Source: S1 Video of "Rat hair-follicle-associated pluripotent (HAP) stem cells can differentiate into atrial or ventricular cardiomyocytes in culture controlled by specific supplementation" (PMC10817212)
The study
The authors take the upper parts of whisker (vibrissa) hair follicles from four-week-old F344 rats, which contain hair-follicle-associated pluripotent (HAP) stem cells, and culture them for 21 days. They use plain serum medium ("non-supplemented") or one of two supplement recipes, aimed at atrial cells (isoproterenol, activin A, BMP4, bFGF, then cyclosporine A) or ventricular cells (activin A, BMP4, bFGF, then IWP4 and VEGF).

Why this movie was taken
To look at the actin skeleton in the living cultured cells. Actin is labelled with the live dye SiR-actin (shown in green), imaged by spinning disk confocal with a 40x oil lens at 75 frames per second. The file is an edited video with the condition printed at top left: it opens with "Non-supplemented cardiomyocytes" and closes with "Ventricular cardiomyocytes"; an atrial section probably lies between, but this is not confirmed. Scale bar 10 µm. No clock is printed, and playback speed after editing is not stated.

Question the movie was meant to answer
How is actin arranged in these living cells, do the cells move, and does either differ between culture conditions?

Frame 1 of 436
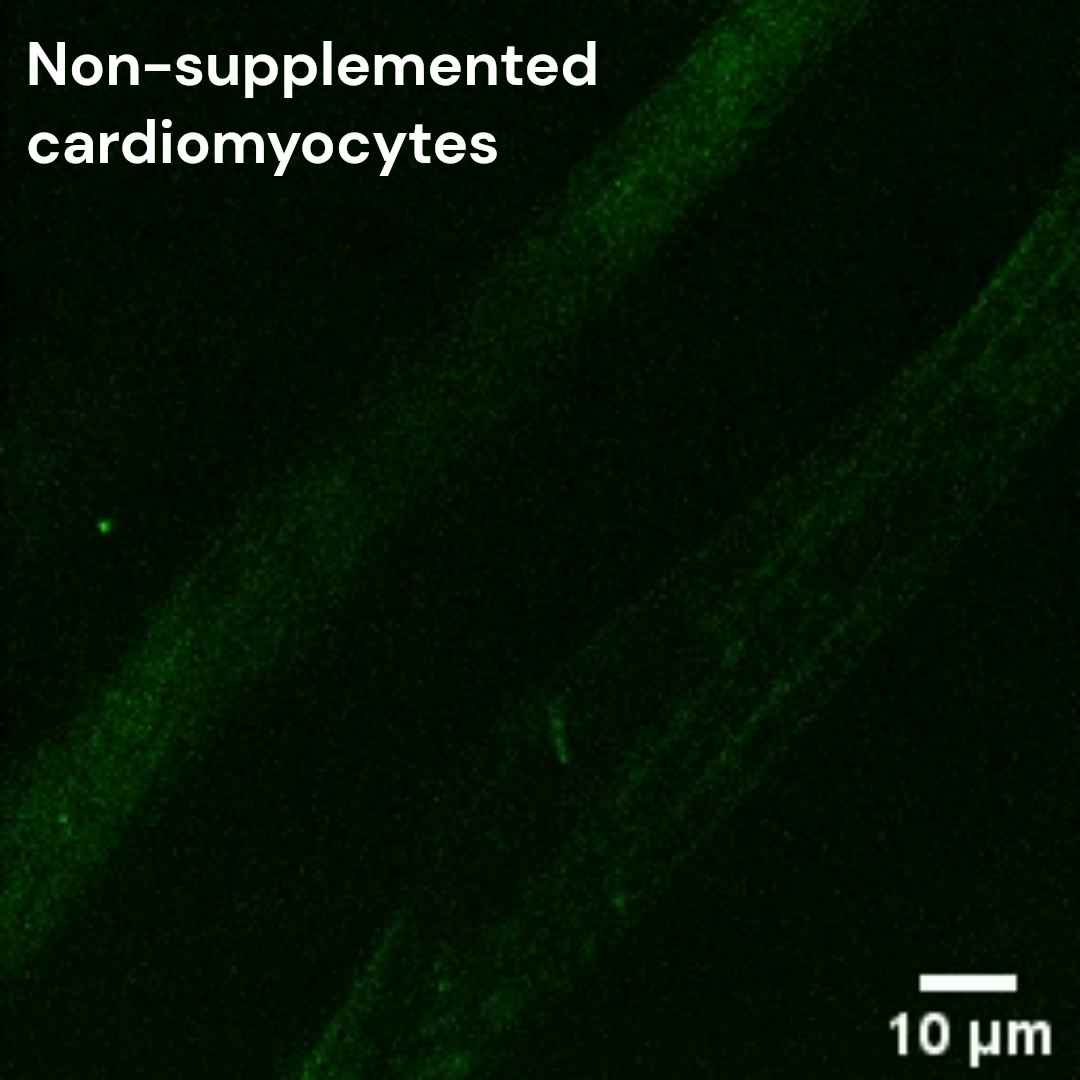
These cells grew out of the upper part of a rat whisker follicle, where HAP stem cells can yield several cell types, and after 21 days in plain serum medium they are labelled as cardiomyocytes. In a mature heart muscle cell, actin thin filaments are anchored at Z-discs and interleave with myosin in sarcomeres about 2 µm long. Each calcium rise lets myosin pull on the actin, so the cell shortens and then relaxes. SiR-actin, a jasplakinolide-based dye, binds filamentous actin, so it reports both how the filaments are arranged and, over time, whether they are being pulled. The movie asks whether the atrial or ventricular factors change either one.

Here two long, narrow cells, or strands of cells, lie roughly parallel and run beyond the field, so they share an axis. One holds fine actin bundles along its length, clearest near its margins; the other gives a hazier signal, perhaps because its filaments lie out of focus or are less bundled. I see no regular cross-striation in either. That fits immature myofibrils or the stress fibres of a fibroblast- or smooth-muscle-like cell, though weak signal could hide sarcomeres. Actin alone cannot settle identity, and one frame cannot show whether they beat.

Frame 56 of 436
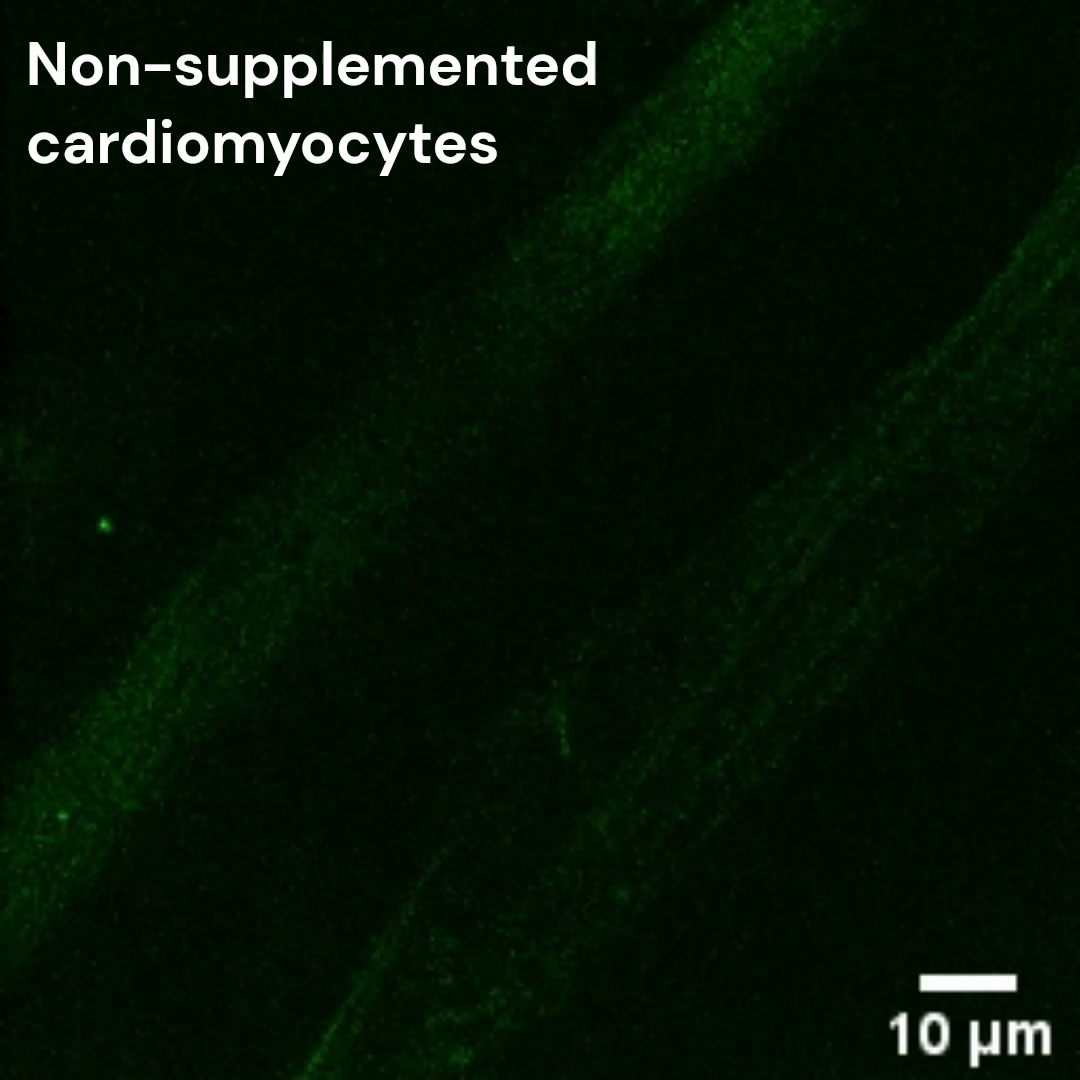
The sharper cell is being pulled along its axis again and again, and its actin keeps its arrangement. It slides about 0.7-1 µm along its length within one or two frames, then slips back over the next two to five. After the movie opens on a displaced cell, five such pulls follow, starting near frames 11, 19, 29, 38 and 49. That spacing of 8-11 frames is close to a rhythm, as expected of a beating source, though uncertain playback speed rules out a beat rate. The bundle along the cell's flank dims during the pulls and returns between them, so it is probably carried out of view, not disassembled.

The hazier strand moves only about 0.2 µm, no more than the specks on and beside it. It may be shifted with the surface it sits on, without pulling itself. The small, simultaneous shift of the specks is much less than the sharper cell's slide, so stage drift is a poor explanation.

Myosin shortening within the sharper cell would explain the pulls, but so would a tug from contracting cells beyond the field. Cross-striations are still not resolved.

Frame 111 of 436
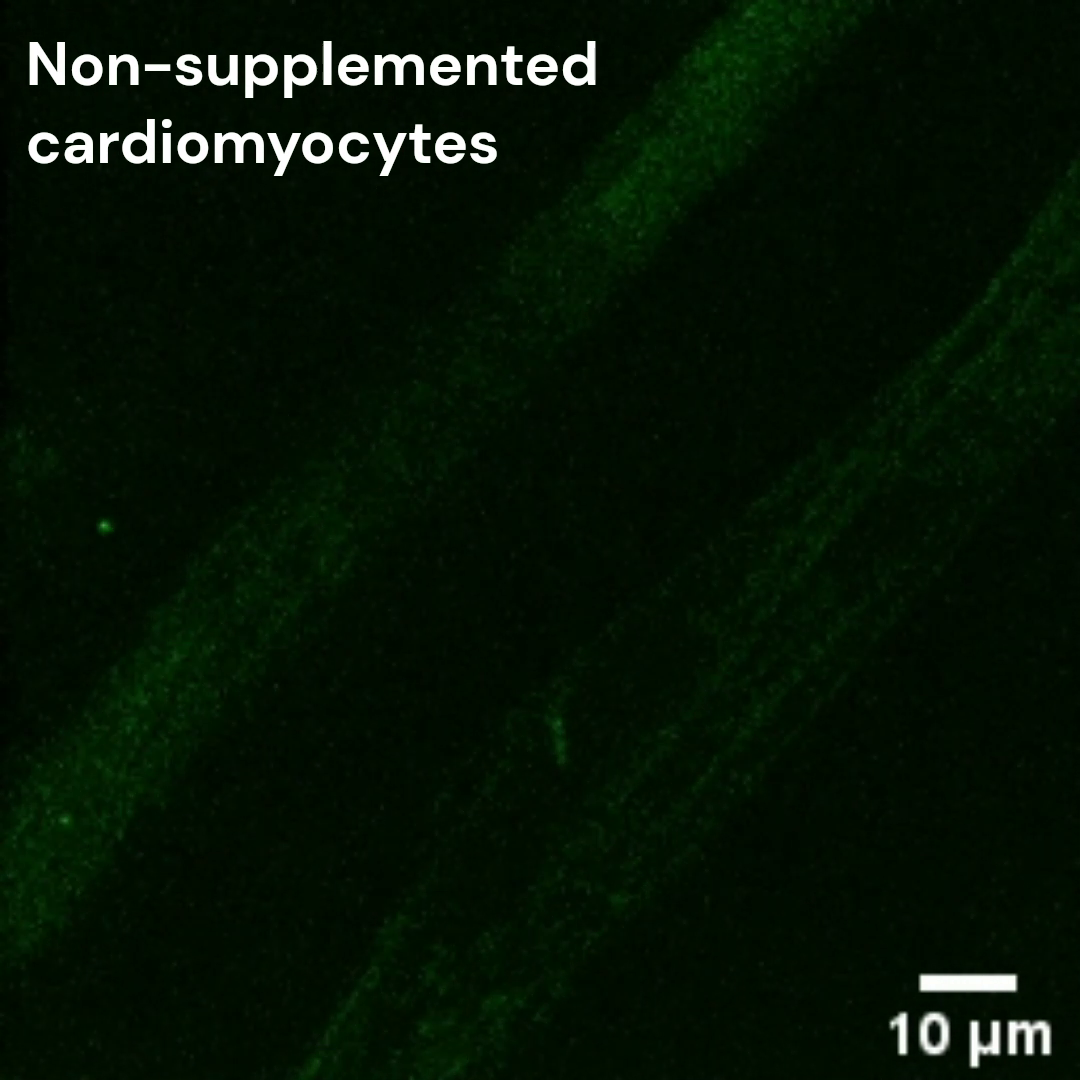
The sharper cell keeps being pulled and released on a regular beat around a persistent actin framework. Pulls start near frames 61, 74, 86 and 99, and a fifth is just beginning at frame 111. The gap is now 12-13 frames, slightly longer than before, so the source has slowed a little but stayed steady. Such regularity is typical of a spontaneous pacemaker, cardiac or otherwise, and argues against random tugging or crawling.

The slide is not equal along the cell. The end toward which it moves shifts about 0.9 µm, the opposite end about 0.6 µm, and the leading end also peaks slightly later. A segment that moves most at its leading end is being stretched slightly, so the force probably comes from beyond that end and this stretch of cell is mostly carried. Actin bundles keep their layout between pulls, which disassembly and regrowth would be unlikely to restore so often.

The hazier strand still moves little more than the specks beside it, so I cannot credit it with a contraction of its own. Regular sarcomeres remain unseen, and which cell generates the force is open.

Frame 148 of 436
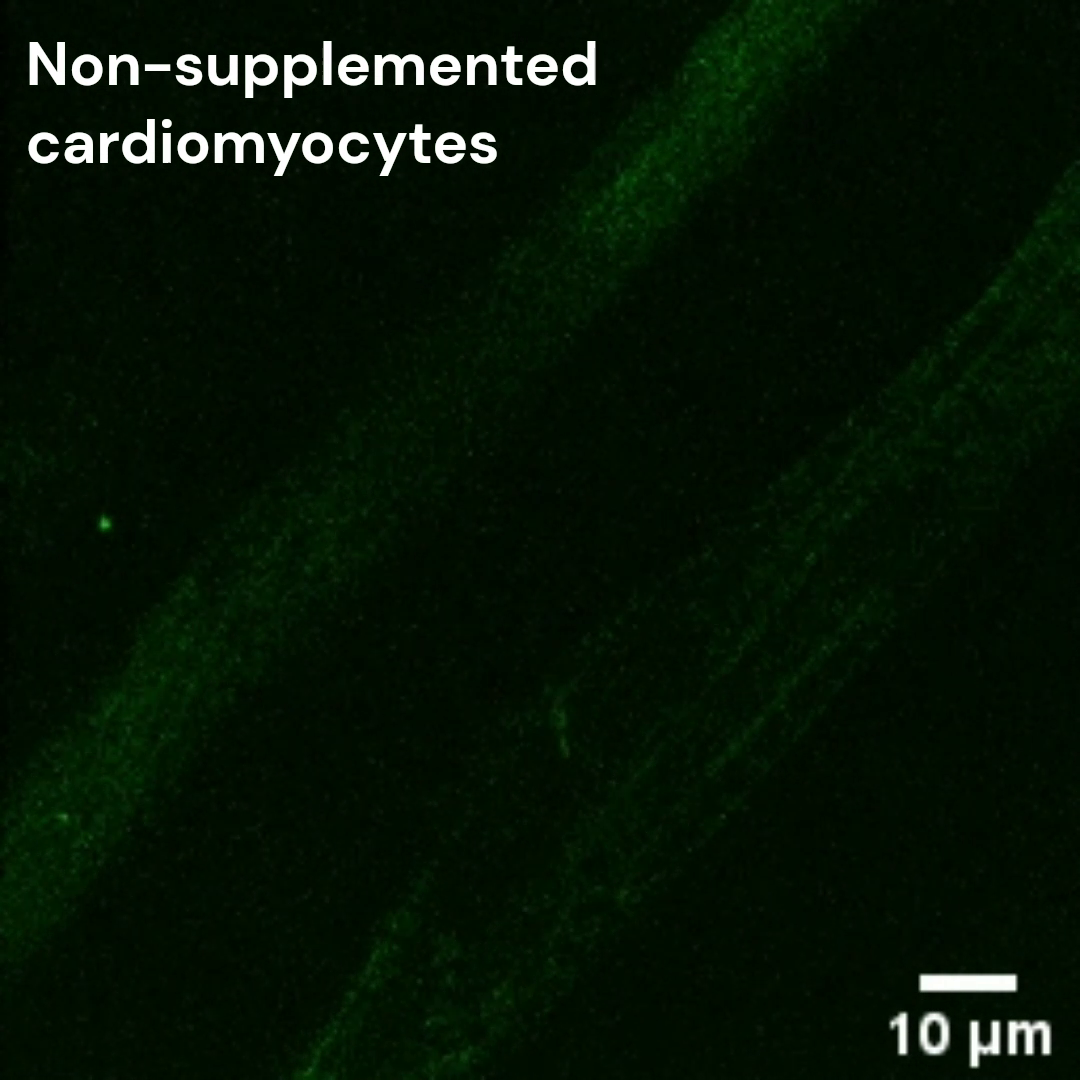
The sharper cell goes through the same pull and release, then rests with its actin unchanged. The pull under way at frame 111 peaks by frame 113. Two more follow near frames 122 and 136, again 11-14 frames apart and again close to 1 µm, and the cell lies still from about frame 140 to the end. Recurring motion without net travel argues against crawling.

Pooling the rest phases, which lifts the weak signal well above its noise, shows the sharper cell's bundles as smooth, continuous cables with no cross-bands near sarcomere spacing. Weak signal therefore no longer explains their absence in this cell, although another depth could still hold some. Smooth cables fit stress fibres of a fibroblast- or smooth-muscle-like cell, or premyofibrils. Stress fibres contract slowly in other cells, so rapid rhythmic pulls are easier to explain if this cell is tugged by striated neighbours out of view. The hazier strand's internal structure stays unresolved.

The movie does not show those neighbours, so a weakly contracting immature cardiomyocote or myotube remains possible.

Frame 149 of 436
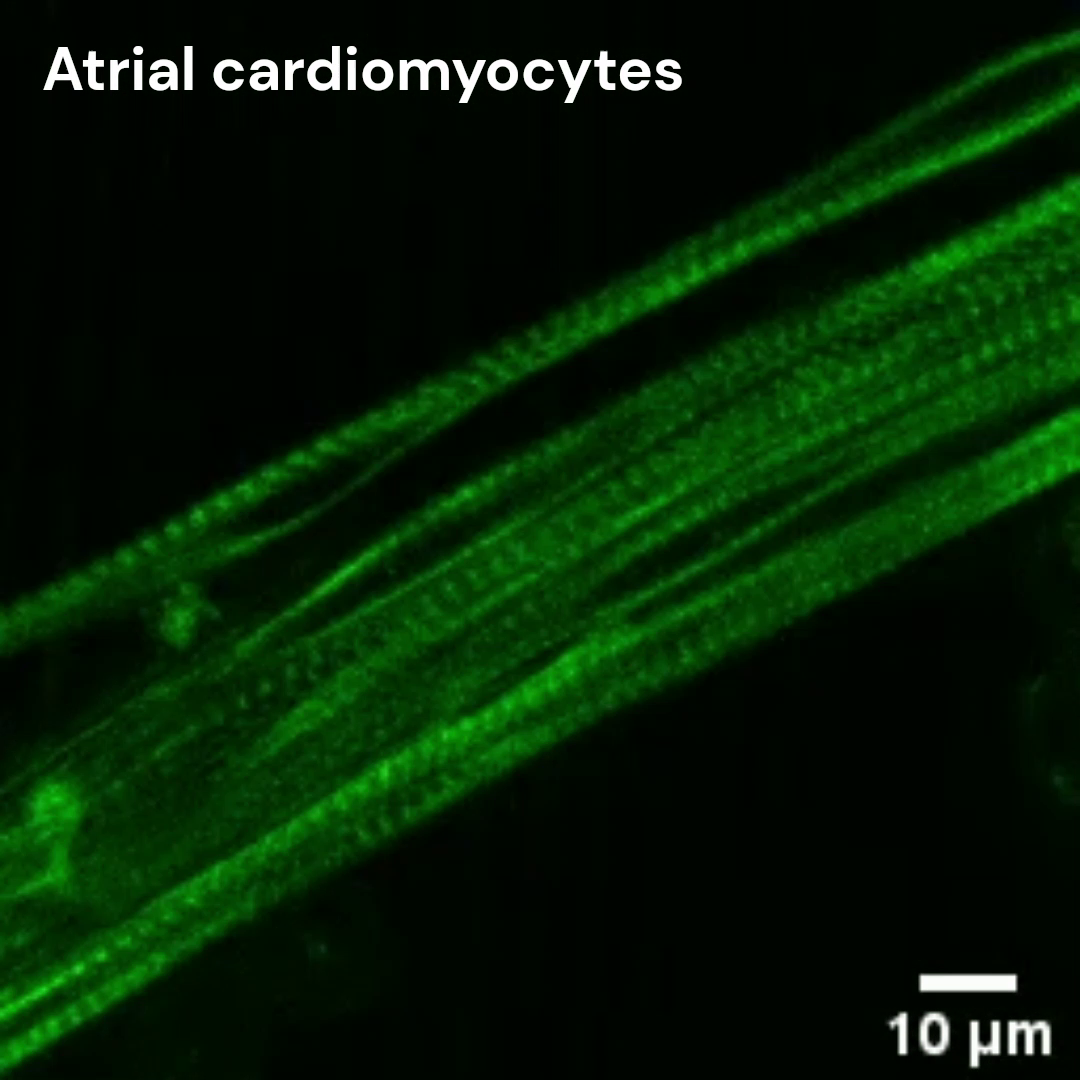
These are different cells, cultured with the atrial factors, so the change is a cut between conditions and not maturation of the earlier strands. Their actin is organised into sarcomeres: regular cross-bands, very roughly 2-3 µm apart, repeat along the narrow upper strand, through the middle of the broad bundle and along its lower flank. Such repeats arise when Z-discs anchor thin filaments in register, letting myosin shortening add up along the cell. Smooth lengthwise cables lie between the banded myofibrils, perhaps stress fibres, less mature myofibrils or sarcomeres out of focus.

This fits isoproterenol, activin A, BMP4 and bFGF, then cyclosporine A, promoting myofibril assembly, but one field cannot prove it. The non-supplemented cells' weaker signal may also reflect dye uptake, focus or exposure; it could have hidden striations in the hazier strand, less easily in the sharper cell. Skeletal myotubes are striated and run parallel too, so actin supports striated muscle, not specifically atrial identity. One frame cannot show whether these cells beat.

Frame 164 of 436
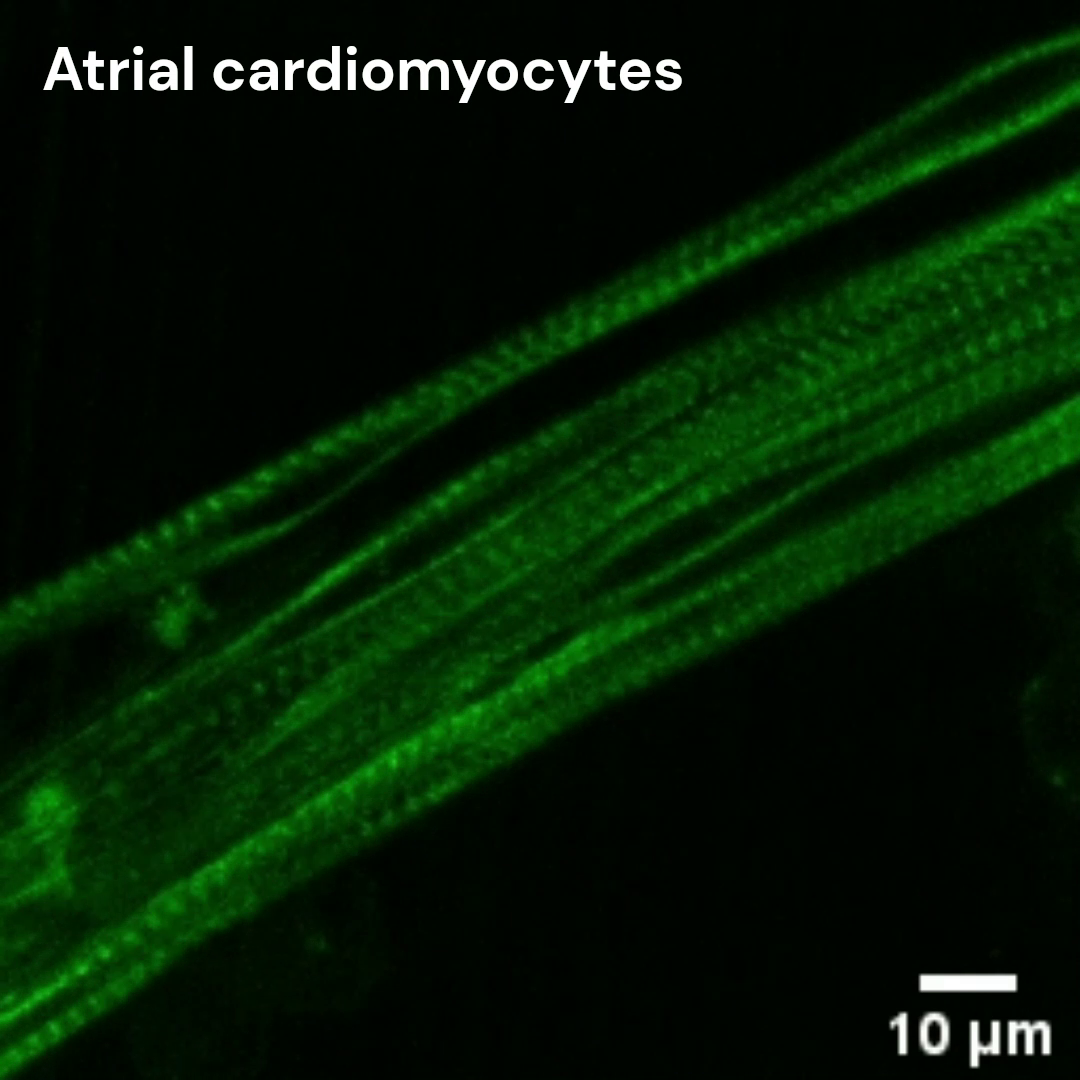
The atrial-factor cells contract and relax with their sarcomeres intact, twice in this interval. The section opens in mid-pull: actin-rich clumps in the broad bundle and beside the narrow strand are both displaced about 1.5 µm along the axis at frame 150, and are back by 153. After a rest to frame 158, the second pull begins in the broad bundle at 159. By frames 161-162 its clump has slid 3 µm and the clump beside the narrow strand 1.7 µm, and both are almost home by 164. A speck well outside the cells moves less than about 0.2 µm, so this is not stage drift.

The pull is much faster than sarcomeres could assemble, and the cross-bands are present throughout, so myosin is probably working in an existing lattice. The narrow strand keeps its spacing near 2.8 µm, so its visible part is perhaps carried by shortening elsewhere. The oblique bands of the upper broad bundle blur when it is pulled and come back sharper during relaxation, as expected if it tilts or thickens through the optical section.

The second excursion is about twice the first in the broad bundle but hardly larger beside the narrow strand. More than one contractile unit may be acting here. Two events cannot yet establish a rhythm.

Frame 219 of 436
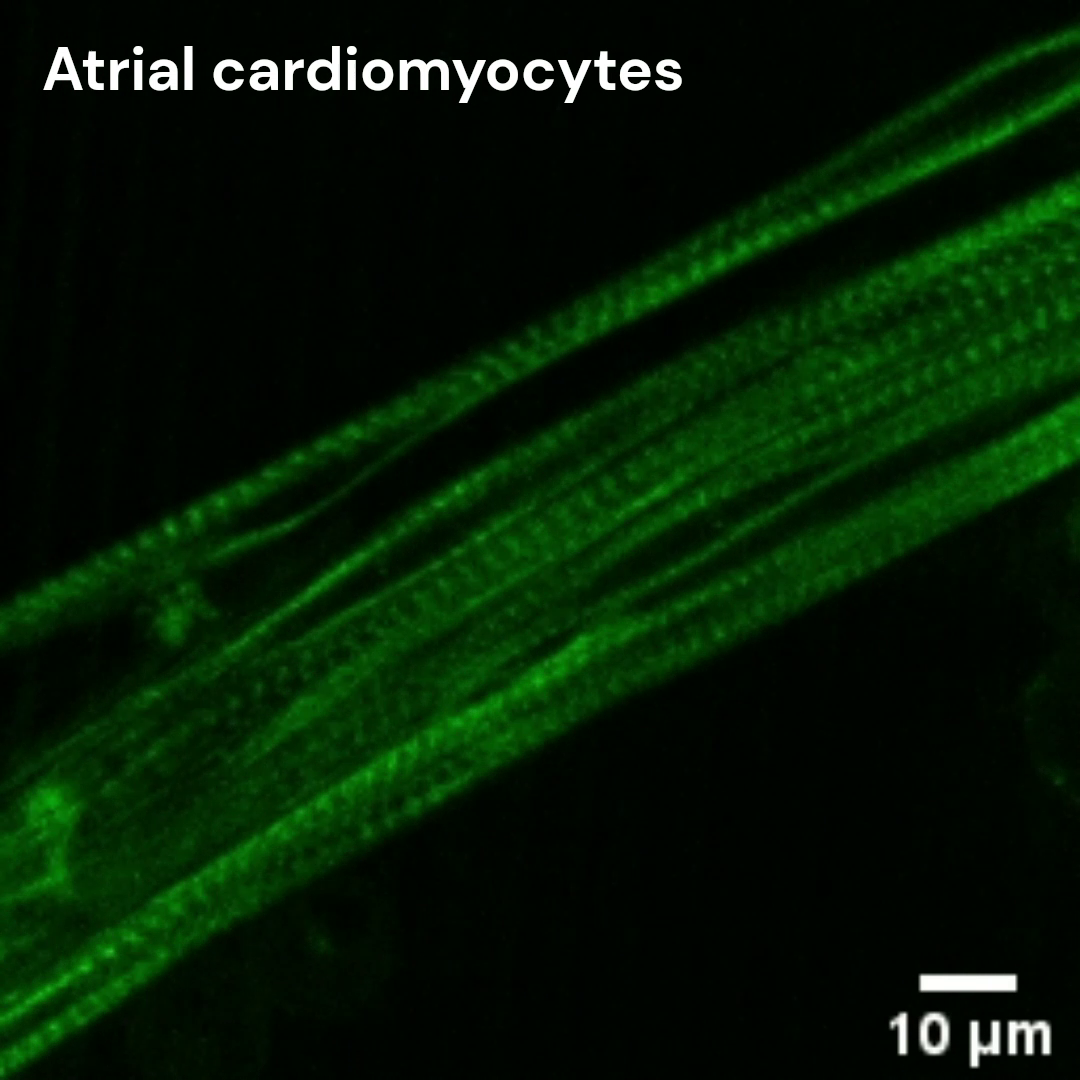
The atrial-factor cells beat repeatedly, and two different contractions share the field. In the first kind, the whole group moves: the lower flank and far end of the broad bundle shift 1-1.4 µm one way, and one to two frames later the narrow strand slides about 2 µm the opposite way. Both clumps then move equally, by 1.4-1.7 µm. These shared pulls start near frames 170, 185, 200 and 214, a steady 14-15 frames apart.

In the second kind, near frames 181 and 207, only the broad bundle pulls. Its clump slides about 2 µm while its far end and the narrow strand stay almost still, so this bundle itself shortens within the field. The clump beside the narrow strand shifts only 0.5 µm. These pulls fall at varying times relative to the shared ones: the pull at 181 runs straight into the shared pull at 185. Separate timing is what two poorly coupled pacemakers would produce; in well-coupled heart muscle, one excitation normally recruits all cells. Skeletal myotubes can also be electrically independent of each other (PMC5095645).

The narrow strand moves as one piece with its band spacing unchanged, so its visible part is probably carried. The oblique bands in the upper broad bundle fade in each shared pull and return, supporting a change of depth.

